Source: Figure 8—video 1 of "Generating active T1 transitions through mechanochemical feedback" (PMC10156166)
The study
Mainly computational. The authors model how tension and myosin in cell junctions might interact during neighbour exchanges (T1 transitions: one junction shrinks away and a new one forms), and compare the model with live chick embryos at the onset of gastrulation.

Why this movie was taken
It is part of the embryo data used for that comparison, filmed at the base of the forming primitive streak. The embryo is from a transgenic chick line with GFP on all cell membranes (myr-EGFP, shown in grey), untreated as far as stated, imaged by light-sheet microscopy. Coloured dots, added by the authors, label the centres of some cells so they can be followed; no meaning is given for individual dot colours. Crossed lines mark single intercalation events: blue (cyan in the frames) is the direction of junction contraction, red the direction in which the new junction extends. Methods give 3 min between acquired frames; many movie frames are repeats and no clock is printed. Embryo axes are not labelled. Scale bar 25 µm.

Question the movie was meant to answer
How do labelled cells and their neighbours rearrange here over time, and how are the marked junction changes oriented?

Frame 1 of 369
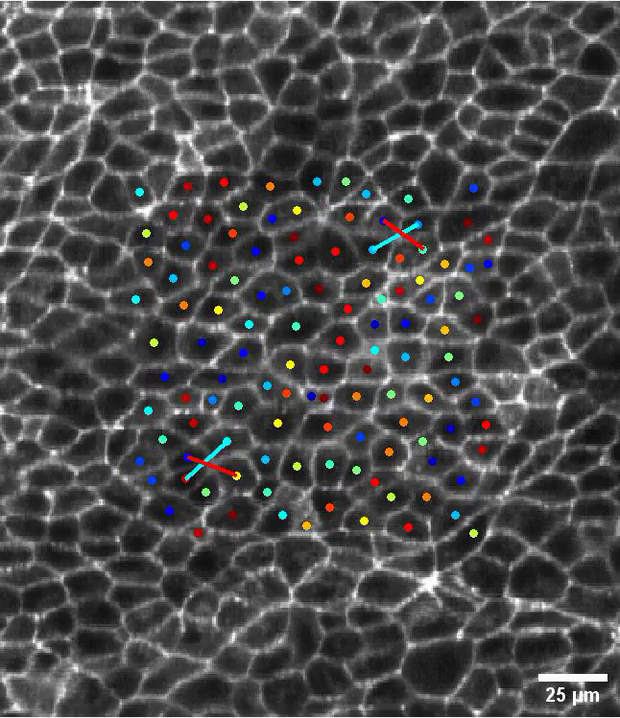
This is the chick epiblast, a one-cell-thick epithelium held together by adherens junctions carrying contractile actomyosin, at the base of the forming primitive streak. In other chick studies, myosin-rich junctions here shrink with directional bias. The resulting neighbour exchanges narrow the tissue along one axis and extend it along the other, feeding the large tissue flows that build the streak, while divisions and cell ingression also remodel the sheet.

In a T1, two neighbours lose their shared junction and the cells at its ends meet across a new one. Each cross joins four such cells: the cyan arm runs between the pair expected to come together, the red arm between the pair expected to part. The labelled patch tests whether exchanges share an orientation and how they add up to a change in tissue shape.

At the start, the epiblast is a continuous sheet of tightly joined polygons varying widely in size, many elongated. The labelled cells form a compact, roughly round patch. Several cells converge on bright points, possibly rosettes or constricting cells. The two marked events have similarly tilted contraction axes, hinting at shared polarity, though two are few. Myr-EGFP outlines membranes, so myosin and tension are not seen directly, and no exchange has yet been witnessed.

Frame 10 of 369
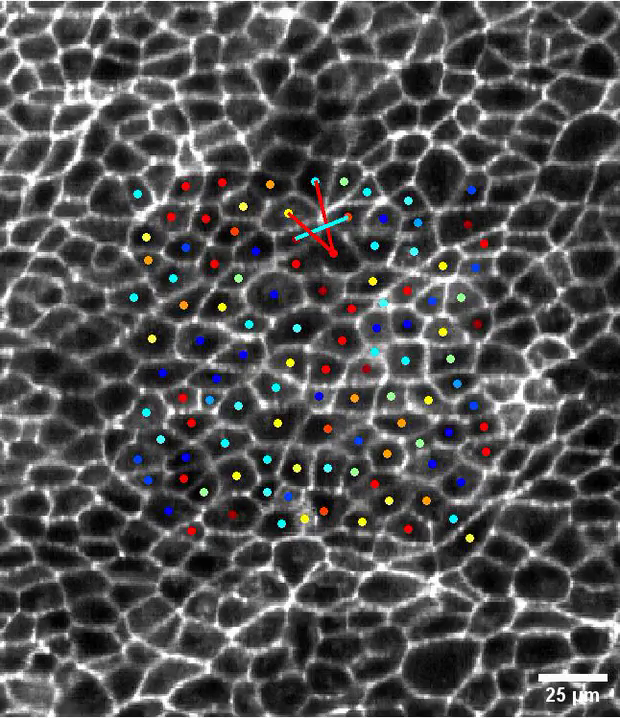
The epiblast rearranges locally here while the labelled patch keeps its overall shape. A newly marked intercalation sits at one of the earlier convergence points, along the edge of the patch. Two extension arms share one contraction arm and link five cells, so this is probably a rosette-like exchange or two coupled T1s around a multicellular vertex. Its contraction axis tilts the same way as the first two, modestly strengthening the case for shared polarity. Oriented actomyosin tension could produce that bias, as could pulling by neighbouring tissue.

The first two marked groups change too little in spacing to show completed exchanges.

Several paired labels become one midway between them, within a continuous membrane outline; this looks like corrected segmentation, not ingression. One such cell near the patch centre is large and rounded, possibly preparing to divide. Membranes look brighter and sharper throughout the field, which is probably a display or focus change, not added membrane or tension.

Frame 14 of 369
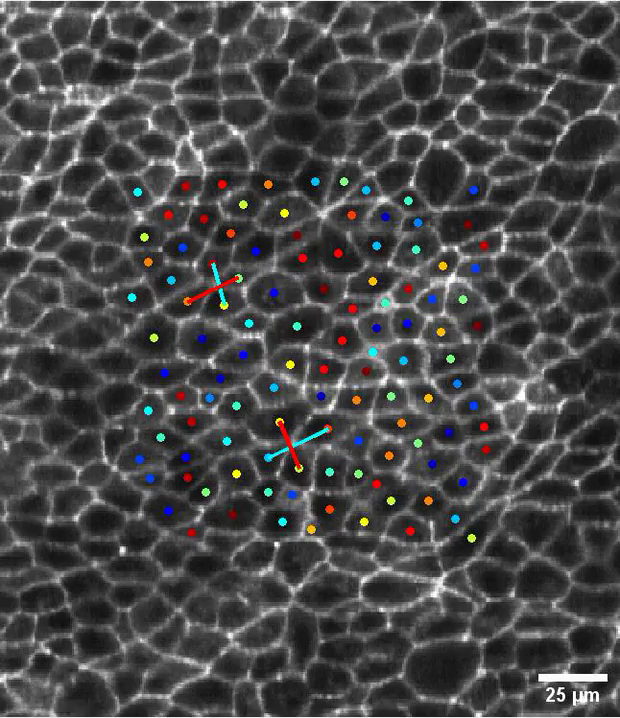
The epiblast goes on exchanging neighbours at scattered sites, and these no longer share one orientation. Of two newly marked events inside the patch, one contracts along nearly the same tilted axis as those before, while the other contracts almost perpendicular to it. That weakens the earlier hint of strict polarity. A directional bias could still exist as a statistical tendency, with local tension fluctuations or passive pulling by neighbours producing exceptions.

The earlier rosette-like group has lost its cross but keeps a bright meeting point of membranes. One of its extension pairs moves apart by roughly 1–2 µm, while its contraction pair does not approach, so resolution is at most partial. Cells in both new groups have so far shifted by about 2 µm or less, too little to show whether these exchanges will go to completion.

The large rounded cell has not divided, and the patch keeps its shape. Membranes return to their starting brightness everywhere, which is a display change.

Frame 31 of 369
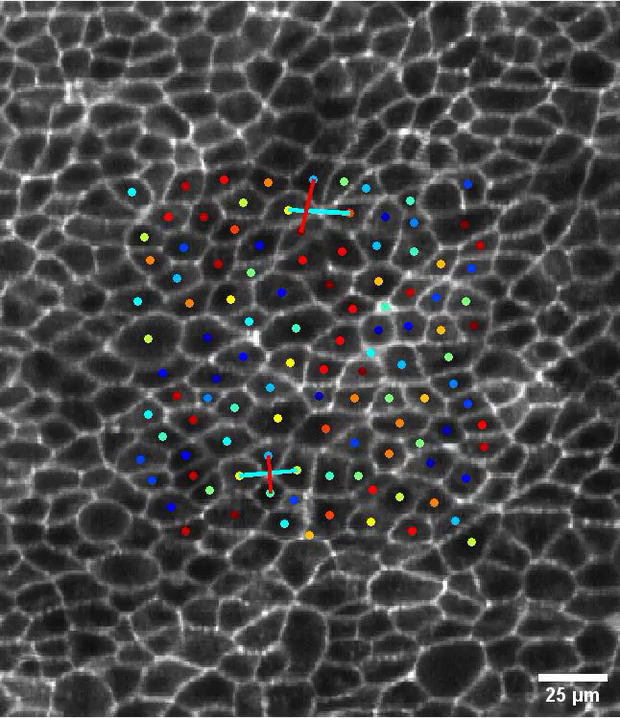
The epiblast now carries its exchanges through far enough to move cell bodies. At both sites marked earlier, the contracting pair closes by 1–2 µm and the extending pair separates, by about 4 µm at one site.

Exchanges also chain together. The cell at the end of that 4 µm separation is soon in a new event, drawing nearly 5 µm closer to a neighbour on its other side. Each switch probably redistributes tension onto adjacent junctions. The rosette-like group is marked again but still meets at its bright point, so it resolves slowly or stalls.

Of the five new events, four contract within roughly 40° of the original tilted axis and one lies well off it, supporting a loose statistical bias rather than strict polarity.

At the patch edge, a large rounded cell narrows at its waist, then appears as a smaller round cell with an indistinct partner, probably a division. In other chick studies, divisions promote rearrangement.

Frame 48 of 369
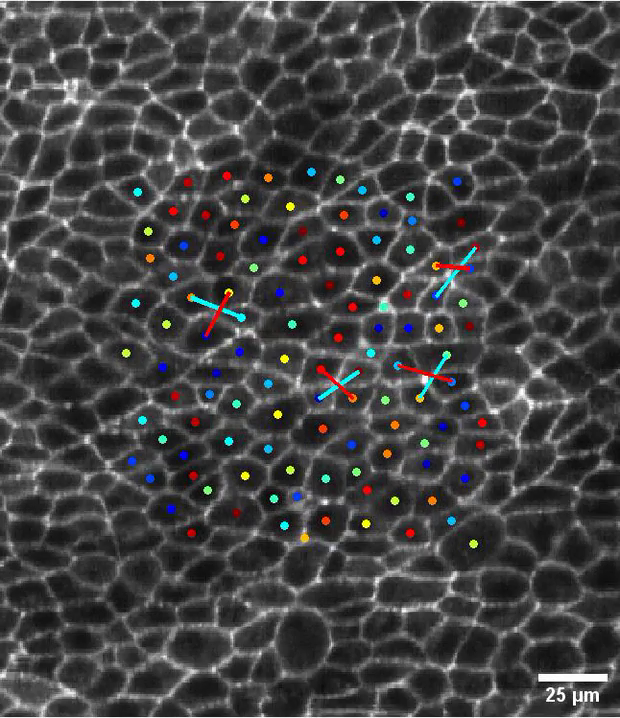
The epiblast completes exchanges and passes them on through cells they share. At the two previously marked sites, the contracting pairs have closed by about 3 and 4 µm and the extending pairs have parted by about 2 and 4–5 µm, as expected for successful T1s. At the rosette-like site, three of the four cells then join a second T1 with a new partner. A central group also passes through a five-cell, rosette-like event before a further switch, so loaded multicellular vertices probably resolve stepwise.

A large rounded cell at the patch margin divides, leaving two daughters whose centres lie about 18 µm apart. A T1 soon follows among cells beside one daughter. The division may have disturbed junction tension there, though one case cannot establish cause.

Among the four current events, three contraction axes lie within about 25° of one another and the fourth is well off, again suggesting a loose bias. The patch has lengthened and narrowed by only 1–3% since the start, so these local exchanges have yet to add up to clear tissue extension.

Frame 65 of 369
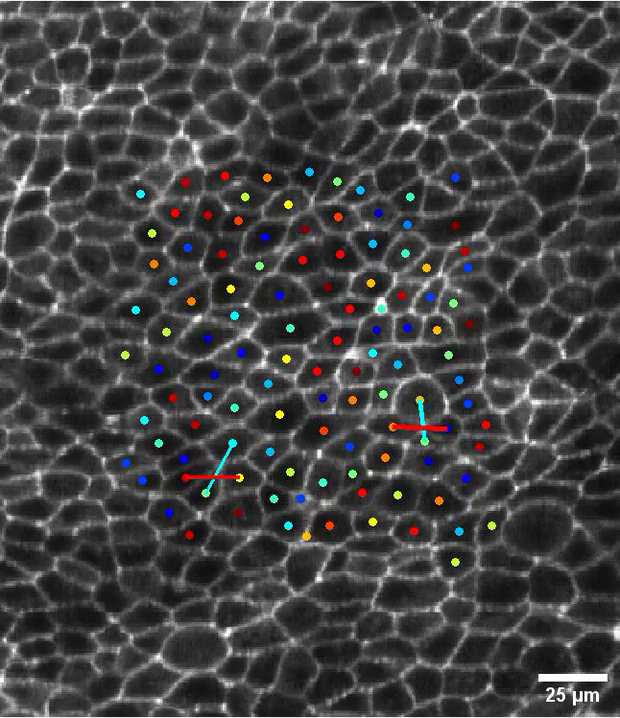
The epiblast finishes several exchanges while cell division acts beside them. In the group marked near the patch's outer flank, the contracting pair closes by about 3 µm and the extending pair parts by about 2 µm, consistent with a successful T1. One other group moves the same way by about 1 µm. In the remaining two, the extending pair separates by 2–3 µm but the contracting pair does not approach.

One contracting cell in one of those incomplete exchanges enlarges and rounds, probably for mitosis, and now takes part in a new event with cells on its other side. Mitotic swelling could therefore be pushing neighbours apart, alongside junctional contraction. At the patch margin, another large rounded cell divides, its daughters' centres lying about 19 µm apart.

The four new contraction axes spread widely: two are steep and two lie far closer to perpendicular to them. This weakens the bias I inferred earlier, and opposing exchanges may partly cancel, fitting the nearly unchanged patch shape.

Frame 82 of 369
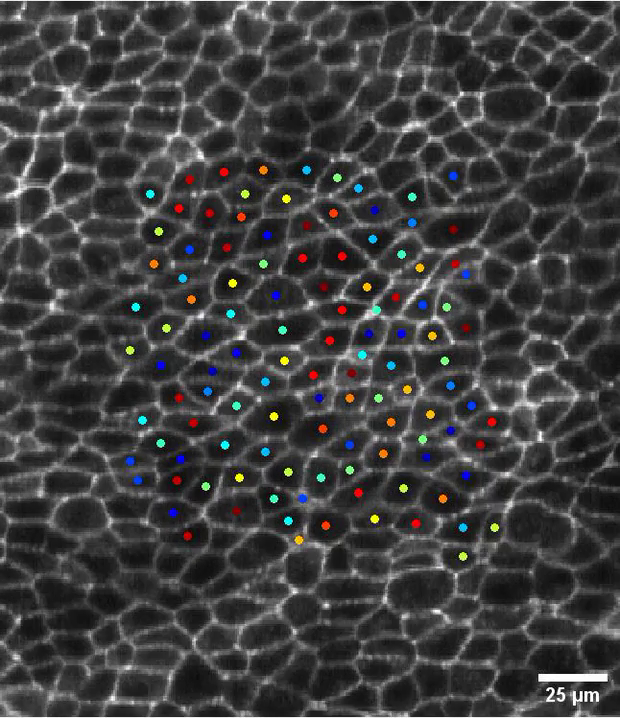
The epiblast cell suspected of mitotic rounding divides, and it leaves two daughters about 12 µm apart. One daughter now sits close to the cell marked as its contracting partner, while the flanking pair parts by about 3 µm. The division runs about 40° off the marked contraction axis, so it matches that axis only loosely. Cell separation may still help this contact form, and junction shrinkage alone need not explain it.

The other marked exchange proceeds as a T1 should: its contracting pair closes by about 4 µm and its extending pair parts by about 3 µm. Three of its cells soon enter another event with a neighbour, again linking successive exchanges.

Of six new events, five contract along axes within roughly 25–30° of one another, steeply across the two preceding axes. These five lie within about 40° of the tilt seen at the start, so the loose bias returns. The patch has become about 3% longer and up to 3% narrower since the start.

Beside a tiny cell whose bright spot fades, neighbouring membranes become long, straight and aligned, possibly reflecting shared tension or stretching.

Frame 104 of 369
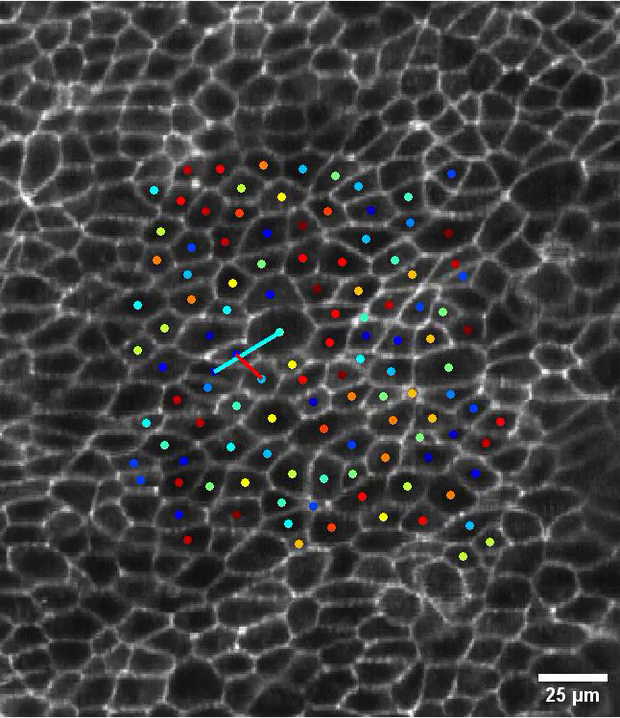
The epiblast carries out a run of successful exchanges, one of them around a cell that is probably rounding up for mitosis. Near the patch centre that cell swells to about 25 µm across. It barely closes on one neighbour while the flanking pair parts by about 3 µm, then three of the four cells join a new marked event that should bring it against the next cell along. Swelling probably helps it gain contacts, though it has not divided. Just outside the patch, another large rounded cell becomes two outlines, probably daughters.

Elsewhere, contracting pairs close by about 1.5–3 µm and extending pairs part by similar amounts. Six of the eight contraction axes lie within roughly 30° of one another, close to the tilt seen at the start. The exchanges begin to show in the tissue: the labelled group lengthens by about 2% and narrows by 1–2%, with most of the narrowing toward one end.

The long, aligned membranes give way to shorter, polygonal outlines, so any stretch or shared tension there was probably transient.

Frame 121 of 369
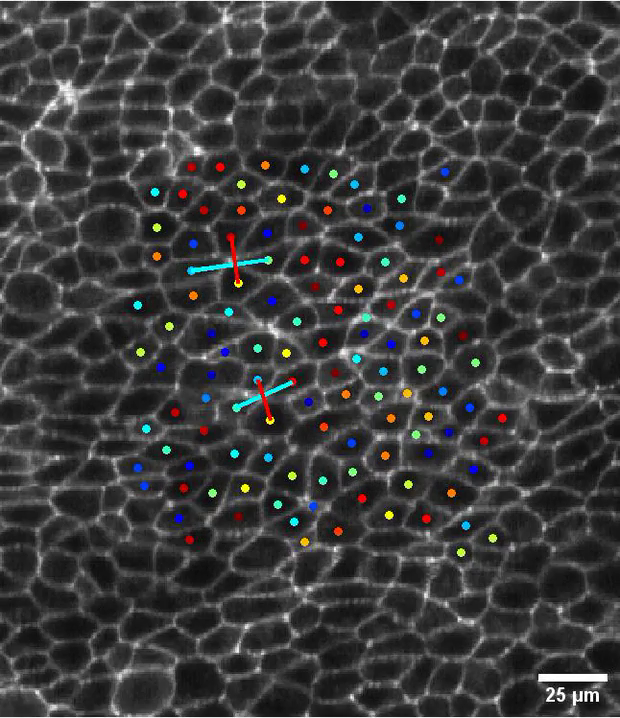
The epiblast again couples division to neighbour exchange. The swollen cell near the patch centre was indeed in mitosis: it divides into daughters about 17 µm apart, with a bright membrane interface between them, probably left by cytokinesis. Its division axis nearly matches the contraction axis marked beforehand. One daughter lands beside the intended partner while the flanking pair parts by 4–5 µm, so division itself probably helps this exchange. That daughter soon borders another marked event. A second labelled cell near the patch's flank also divides, leaving daughters about 19 µm apart.

Away from these divisions, one contracting pair closes by about 6 µm overall and another by 2–3 µm, while their extending pairs part by 1–2 µm. One cell from the second group enters a further event.

All six new contraction axes tilt the same way, within about 40°, close to the previously marked axis. The bias therefore persists, and the patch narrows by a further 1–2%, making it about 4–7% narrower than at the start. So oriented exchanges are slowly becoming tissue shape change.

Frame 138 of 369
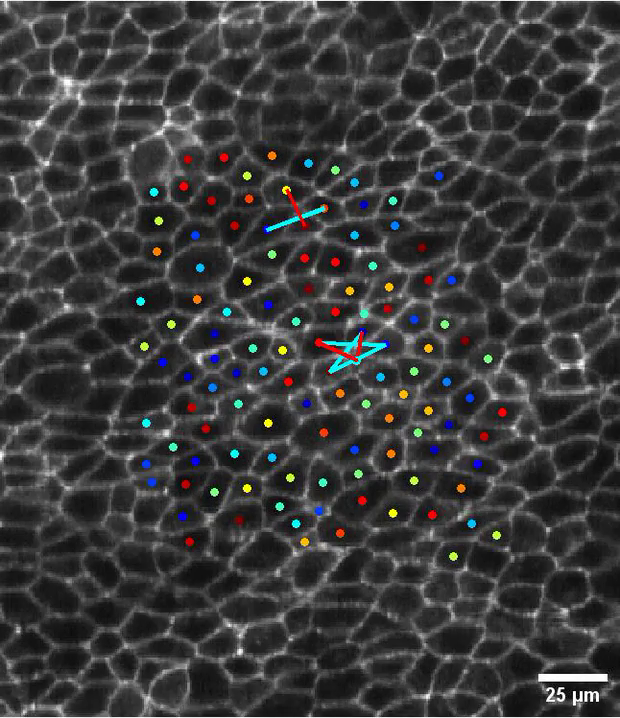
The epiblast relays exchanges from cell to cell. Both earlier groups finish like T1s: one closes by about 3 µm and parts by as much, while the other closes by about 1 µm but parts by nearly 4 µm. From the second group, one cell slips between successive neighbours in two further events, each contracting and extending by about 2 µm. A contacting cell there swells and rounds, probably for mitosis, as it closes nearly 3 µm on a new partner.

Near the patch centre, the cell that had been the intended partner of the earlier mitotic cell now divides too, leaving daughters about 16–18 µm apart with a bright boundary between them. Its axis is 30–40° off the contraction axes it was last marked on, so here division and exchange align only loosely.

On the patch's opposite flank, another marked exchange scarcely moves its cell centres. Some of its cells then join a five-cell, rosette-like event, so that cluster probably resolves stepwise.

Six of seven new contraction axes lie within about 35°, sustaining the recent bias. The patch lengthens by about 1% and narrows by about 2%, as expected if these exchanges narrow the tissue along their shared contraction axis.

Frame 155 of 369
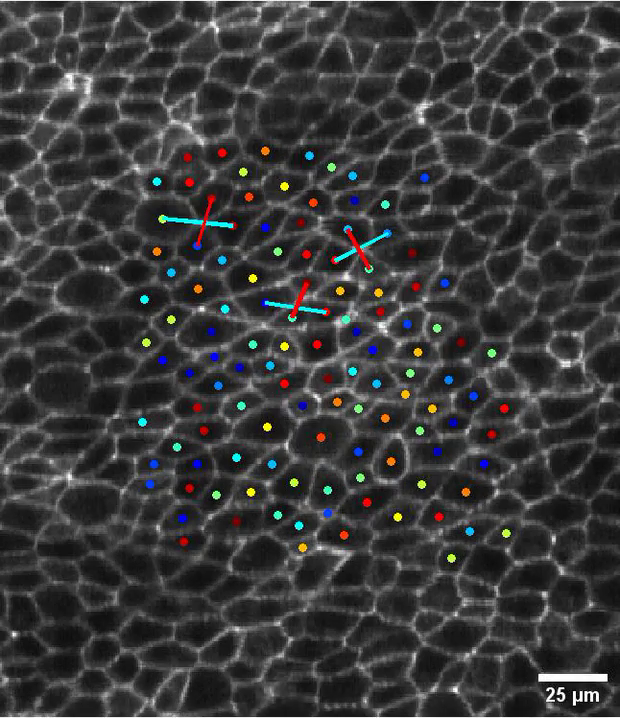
The epiblast resolves its rosette-like cluster: one cell closes about 2–3 µm on the cell opposite, while the pair it passes between parts by about 4 µm. Other marked exchanges mostly contract and extend by 1–4 µm, and two cells from one quickly enter another.

Division again acts beside intercalation. A large rounded cell in the patch divides, leaving daughters about 19 µm apart. A neighbour shifts toward the gap between them and parts by about 4 µm from its marked extension partner. On that event's contraction axis lies a second, swollen cell, so mitotic rounding and division next door may both assist this exchange. A third cell nearer the patch's middle also swells, to about 23 µm, without dividing.

Six of eight new contraction axes fall within about 50°, and two are nearly perpendicular, so the bias persists loosely. The patch lengthens by about 2% across the favoured contraction direction and narrows by about 2% along it. This is the pattern intercalation should give, even while enlarging cells add width locally.

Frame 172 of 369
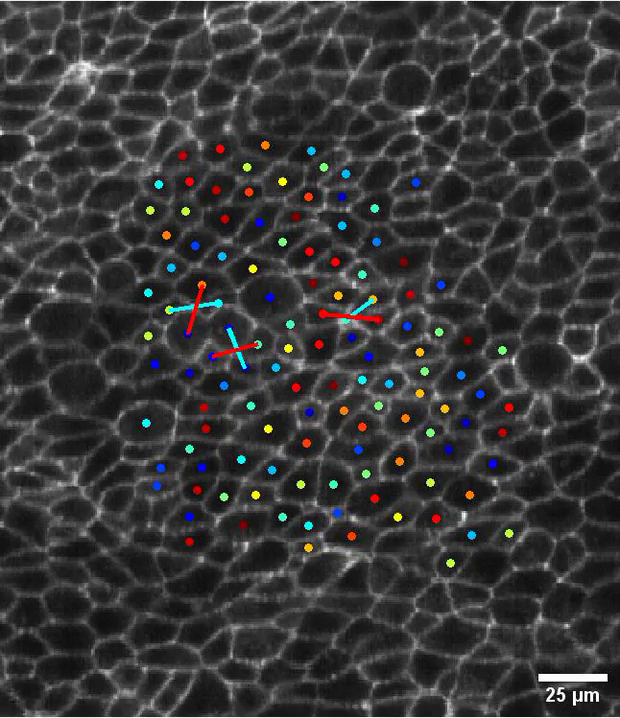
The epiblast now pairs three labelled divisions with intercalation, all oriented within about 15° of the favoured contraction axis. The swollen cell named on a contraction axis last time splits; one daughter lies beside the intended partner as the flanking pair parts by 3–4 µm. A second rounded cell nearby repeats this after its own event is marked, and its flanking pair parts by about 4 µm. The third, nearer the patch's middle, leaves a bright membrane interface between daughters whose spacing grows from about 15 to 21 µm.

Ordinary exchanges continue. Two marked pairs close by about 5 and 3 µm as flanking pairs part by 3–4 µm; one closing cell swells, probably entering mitosis.

Seven of eight new contraction axes fall within about 30°; the exception, nearly perpendicular, involves a fresh daughter. The patch lengthens by 2–3% and narrows by about 2%, so T1s still win overall. Divisions along the contraction axis probably add width where they occur, which would partly offset the narrowing.

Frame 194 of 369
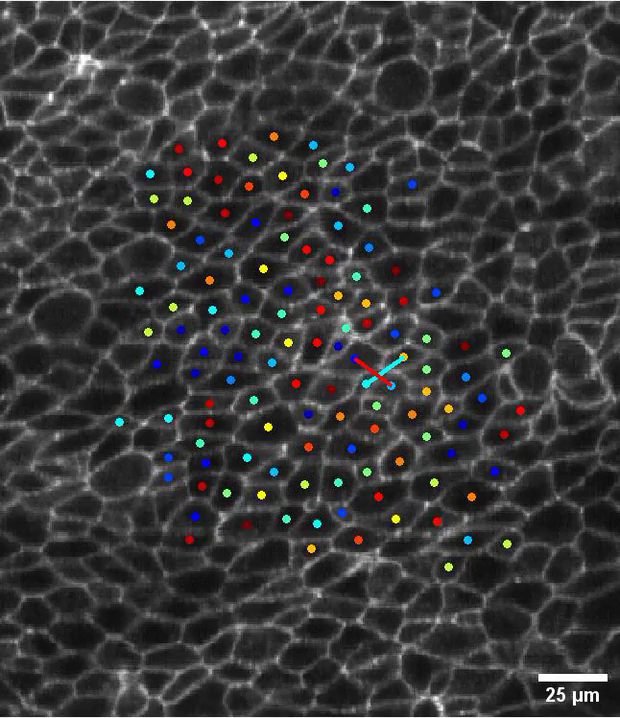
The epiblast goes on converting its exchanges into tissue extension. The patch lengthens by 2–3% along the favoured extension direction and narrows by about 3% across it, the strongest narrowing so far, with one end tapering most. Its middle stays wide. There, the swollen cell divides, leaving daughters about 15 µm apart, and a rounded cell at the adjacent margin leaves daughters that spread from about 13 to 17 µm. Both divisions lie close to the contraction axis, so they probably offset narrowing locally.

Most marked exchanges contract and extend by 1.5–5 µm. At one end of the patch, three linked events pass along shared cells. Eight of eleven new contraction axes fall within about 25°. The three steep exceptions share one flank neighbourhood, whose next exchange returns to the favoured axis, so local packing or tension may transiently override the bias.

One earlier exchange does not follow the T1 pattern: its extending pair draws 1–2 µm closer. Small cells crowd around bright membranes there, possibly reflecting apical constriction, though no cell is seen to ingress.

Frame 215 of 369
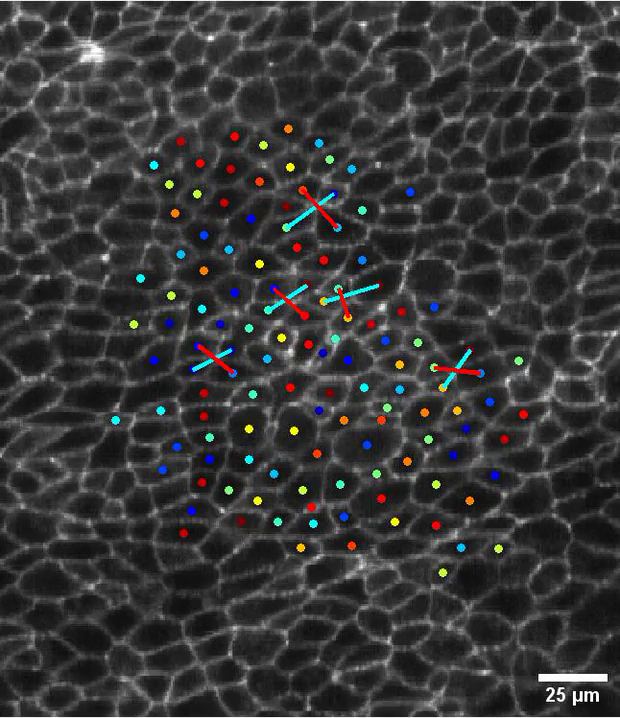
The epiblast keeps extending its two ends apart while division and mitotic swelling widen its middle. A labelled cell rounds up, becomes the partner in a marked event, then divides nearly along that event's contraction axis. Its daughters lie about 16 µm apart, one shifts toward the intended partner, and the flanking pair parts by 3–4 µm, so division again probably assists the exchange. A cell close by swells to about 25 µm, probably for mitosis, and the patch widens there by roughly 2–4%. Away from these cells one end narrows by 2–3%, and the patch lengthens by only 1–2%.

Exchanges in the crowded central region proceed as T1s should, closing and parting by about 2–3 µm, and pass along shared cells. One of these contracts nearly perpendicular to the usual axis yet still succeeds, and another is a five-cell, rosette-like event. The preferred axis first loosens, then all five current contractions fall within about 40°. Small cells persist around the bright central membranes, still without clear ingression.

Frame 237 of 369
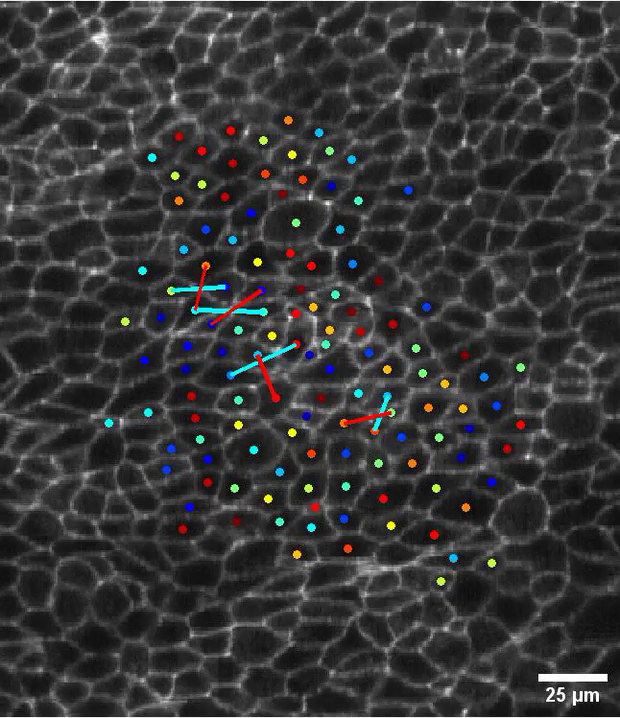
The epiblast now gains clearer net extension. The patch lengthens by about 3% and tapers slightly at its narrow end, while its broadest part, where divisions cluster, keeps its width, so average width hardly changes.

The cell that had swollen to about 25 µm divides, its daughters spreading to about 21 µm. One ends up near the marked partner as the flanking pair parts by 3 µm. This division runs within about 20° of its contraction axis, so cell separation probably again assists the exchange. A marked cell near the crowded centre also rounds and divides, leaving daughters about 15 µm apart, one nearer the intended partner. It divides about 35–40° off its contraction axis and its flanking pair hardly moves further, so its help is less clear. A third cell swells while closing by about 3–4 µm on two successive neighbours, but has not divided.

Around nine of twelve new contraction axes fall within about 35°. The steep exceptions cluster on one flank, where an earlier steep exchange closes by 4 µm and parts by 5 µm, partly opposing patch narrowing. Ingression remains unseen.

